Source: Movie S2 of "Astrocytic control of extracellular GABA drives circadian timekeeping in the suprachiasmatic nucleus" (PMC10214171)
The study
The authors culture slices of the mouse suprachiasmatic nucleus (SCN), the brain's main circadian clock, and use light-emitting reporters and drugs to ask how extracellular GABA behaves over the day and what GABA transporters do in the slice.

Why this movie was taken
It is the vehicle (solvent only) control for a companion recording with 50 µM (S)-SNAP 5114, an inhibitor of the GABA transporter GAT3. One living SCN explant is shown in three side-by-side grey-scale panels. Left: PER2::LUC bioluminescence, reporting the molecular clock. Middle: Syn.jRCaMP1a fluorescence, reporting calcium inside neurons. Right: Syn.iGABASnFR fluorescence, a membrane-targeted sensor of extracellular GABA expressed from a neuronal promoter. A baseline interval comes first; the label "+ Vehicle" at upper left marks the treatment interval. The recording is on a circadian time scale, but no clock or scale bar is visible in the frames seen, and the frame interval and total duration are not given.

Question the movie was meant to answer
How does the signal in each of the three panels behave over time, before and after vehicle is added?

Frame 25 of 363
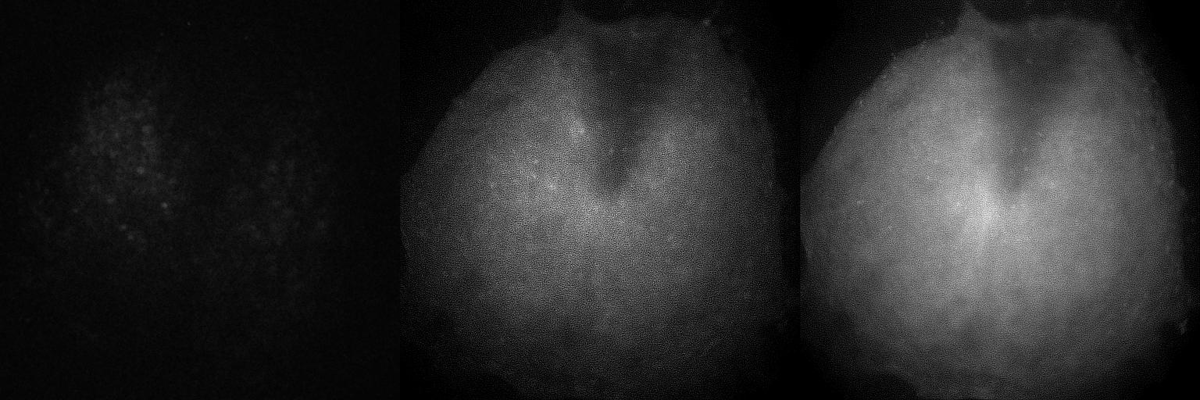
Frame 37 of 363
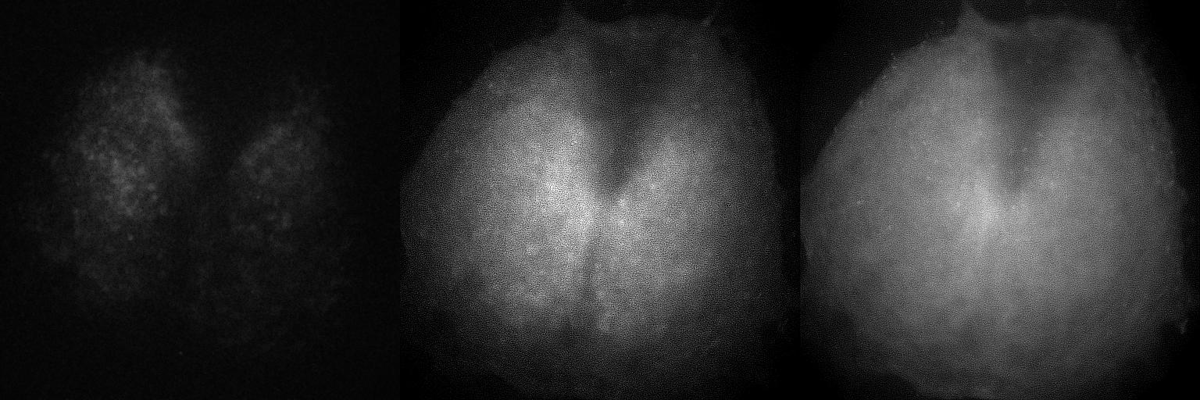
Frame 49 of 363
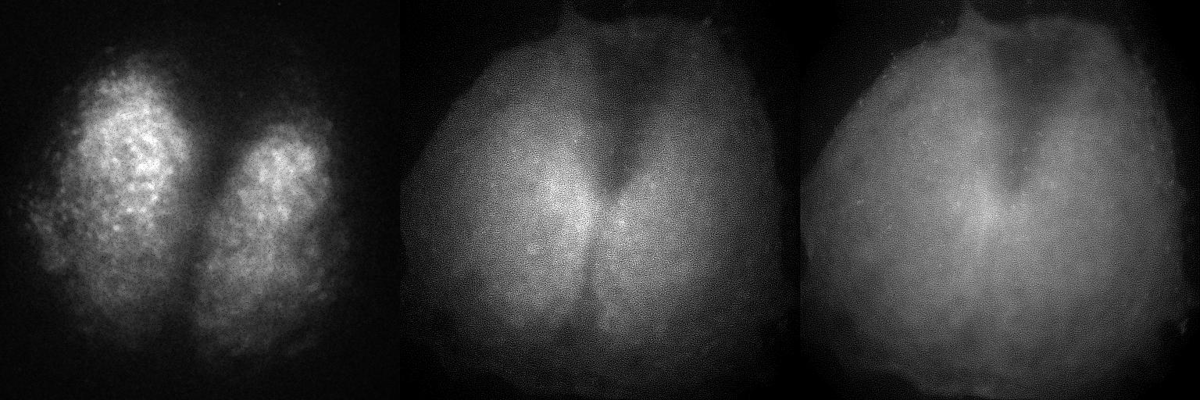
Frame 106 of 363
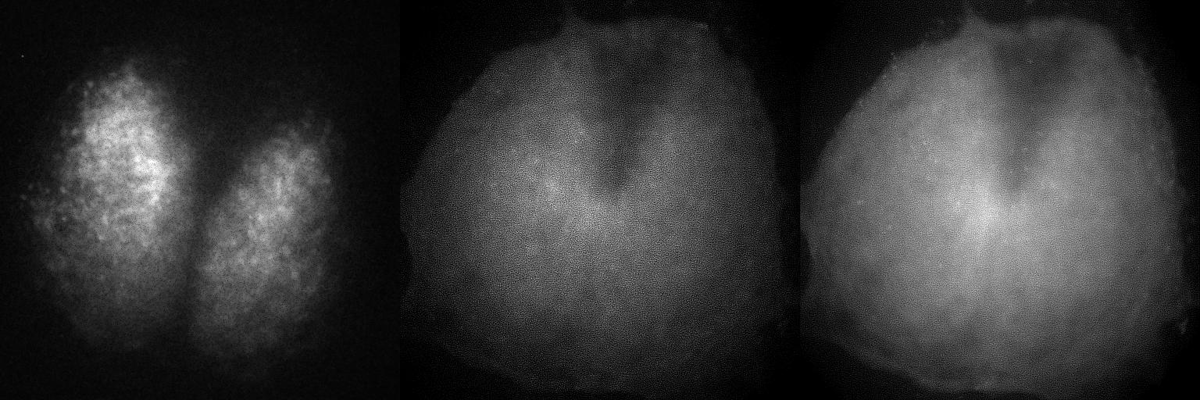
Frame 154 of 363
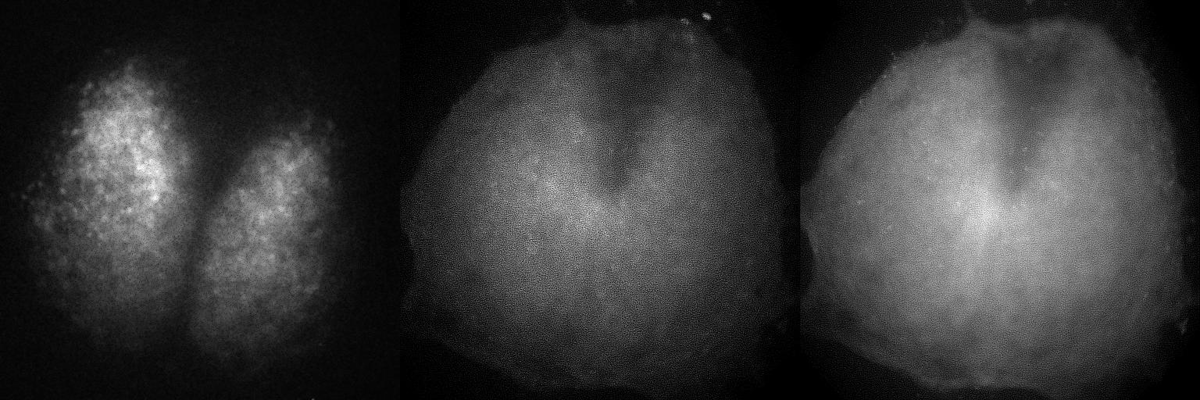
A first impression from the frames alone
A central PER2 cluster stands out on the rising side of each trough but not on the falling side, suggesting a distinct early-restarting group rather than just bright reporter. Seen: late in the PER2 fall (frames 73, 166, 311) the residual signal is diffuse and the central cluster is not clearly favoured. About ten frames later (83, 176, 321), and also at 228, the same compact cluster is the brightest PER2 in the slice, with a darker gap between it and the faint dorsomedial band. A cluster that is simply brighter should stand out on both sides of the trough, so this weakens the earlier note that strong reporter expression explains it. The notes also say the cluster turns upward a frame or two before the margins but reaches half its rise about three frames later. Inference: PER2 may restart at two foci, with the cluster holding early cells, cells with a slow or broad PER2 waveform, or a mix of early cells and later neighbours in one patch. In other work the SCN core and shell differ in phase; the identity of these cells is unknown.

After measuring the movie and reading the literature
A patch of early clock cells inside SCN
In one cultured brain-clock slice, a small patch in the middle of one nucleus starts each daily rise of the clock protein PER2 about one to one and a half hours before its surroundings, possibly because it mixes some early-running cells with normally timed ones.

In 6 of 6 measured cycles of this one explant, a compact central patch in the larger nucleus leads the tissue around it out of the PER2 trough. At equal whole-slice brightness the patch equals its ring on the way down (ratio 0.89-1.07) but is 1.65-1.96 times brighter on the way up. A mask drawn from three baseline cycles predicts the three after vehicle (fall 0.99-1.08, rise 1.80-1.92). At peak, patch and ring are equally bright (173 vs 168), so stronger reporter expression is not the cause, as the first reader argued.

What was not tested comes next: no optically clean single-cell traces, no staining, no second slice with the same patch. The cell type and the mechanism are therefore unknown.

The timing needs a correction. The patch is late at half-rise only against the dorsomedial margin. Against its ring it is early at trough (3.2 frames), 10% rise (2.5), half-rise (1.4) and peak (1.4), and also slightly early on the fall. A frame is about half an hour if the cycle is 24 h.

A mixture explains this simply: 0.92 of the ring's trace plus 0.17 of the same trace advanced five to six hours, with error about four to five times smaller than ring plus a constant. An unsupervised decomposition groups the patch with the dorsomedial margin. But only 4 of 9 trough-bright cells in the mask show clearly early local contrast, and nearly all its pixels, not a minority, start early. A patch-wide early or broad waveform thus remains a serious rival. The calcium rhythm leads by only half a frame.

Repetition is limited. S3 shows the patch in 3 of 3 baseline cycles, but its texture in all three channels shows it is the same explant turned 20 degrees. S1, the one independent wild-type slice, has no compact central cluster (0 of 1), although edge patches there are equally strong on a general index, where the S2 cluster itself ranks only fifth. A treated CRY-null slice has no stable pattern.

The main-text and SI passages and Figs 1-3 examined show whole-slice rhythms only; SI figure pages and Figs 4-5 were not viewed. The nearest published result is the phaseoid report, small groups about five hours out of phase near the PER2 trough (PMC8431825), followed by a phase-ahead oval centre in horizontal slices (PMC5557852). What remains is a larger, well-measured example of known local phase heterogeneity, in one explant.

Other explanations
1) Most cells in the patch have a modestly earlier or broader waveform (about 33%). For: early 15% rise across almost all pixels, full width at half maximum 21 vs 20 frames, and only 4 of 9 cells with clearly early contrast. Against: a fixed-lag two-phase sum fits with small error, though this is a descriptive fit, not proof of two cell groups.
2) Brighter reporter only (<2%). Against: equal mean peak brightness, ratio about 1 on the fall and 1.8 on the rise.
3) Constant offset or persistently bright cells (about 3%, as main cause). For: such a cell exists at (169,140), and the 3% level shows fall ratios up to 1.24. Against: poor ring-plus-constant fit.
4) Drift, focus, splice, saturation (<1%). Against: about 1 px drift in baseline; pattern survives repositioning and a second recording; little saturation.
5) Smooth part of the dorsomedial wave, or out-of-focus margin tissue lying below (about 2% as sole cause). For: ring plus margin signal fits fairly well (RMS 4.8/4.9) and NMF groups them. Against: later tissue separates the two in plane and the fixed-lag fit is better. Depth is untested.
6) Response to vehicle. Against: present in baseline.

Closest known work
Nearest: PMC8431825 (opened in part; Yoshikawa 2021, 'phaseoids'): near the PER2::LUC trough, small groups of cells are stably out of phase with surrounding tissue, about 5 h in the example. Same: reporter, moment, size of fitted lead, stability. Left as new: one larger compact patch with matched-level rise/fall ratios, in one explant.
PMC5557852 (opened in part; 2017): sharply demarcated, phase-ahead oval region at the SCN centre. Differs: horizontal slices, Per1-luc in the passage read, photoperiod treatment, low amplitude there.
PMC3017566 (opened in part; Evans 2011): regional PER2::LUC phase heterogeneity, early dorsal regions, between-animal variation.
PMC4159586 (opened in part; Pauls 2014): spatial clusters activated in sequence.
PMC12218236 (opened in part; 2025): PER2 phase maps with a dorsal leading lip and a wave spanning about 6 h.
PMC6301697 and PMC11918361 (opened in part): spatial modes and phase-ordered PER2 clusters.

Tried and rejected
Brightness alone (equal peak; matched-level ratios). Constant offset (poor fit). Drift and saturation (small). Circular mask choice (held-out cycles and S3 agree). S3 as an independent slice: rejected, cell-scale correlation 0.83-0.87 in all three channels at 20 degrees with one common offset, against 0.06-0.15 at the control angles printed. A strong calcium or GABA lead: not found. A matching cluster in the smaller nucleus: only a few early specks visible. On a general centre/surround index the cluster is not the strongest spot: 0.52, fifth of the eight highest in S2, behind margin and edge sites. Proof of early single cells: not achieved (4 of 9).

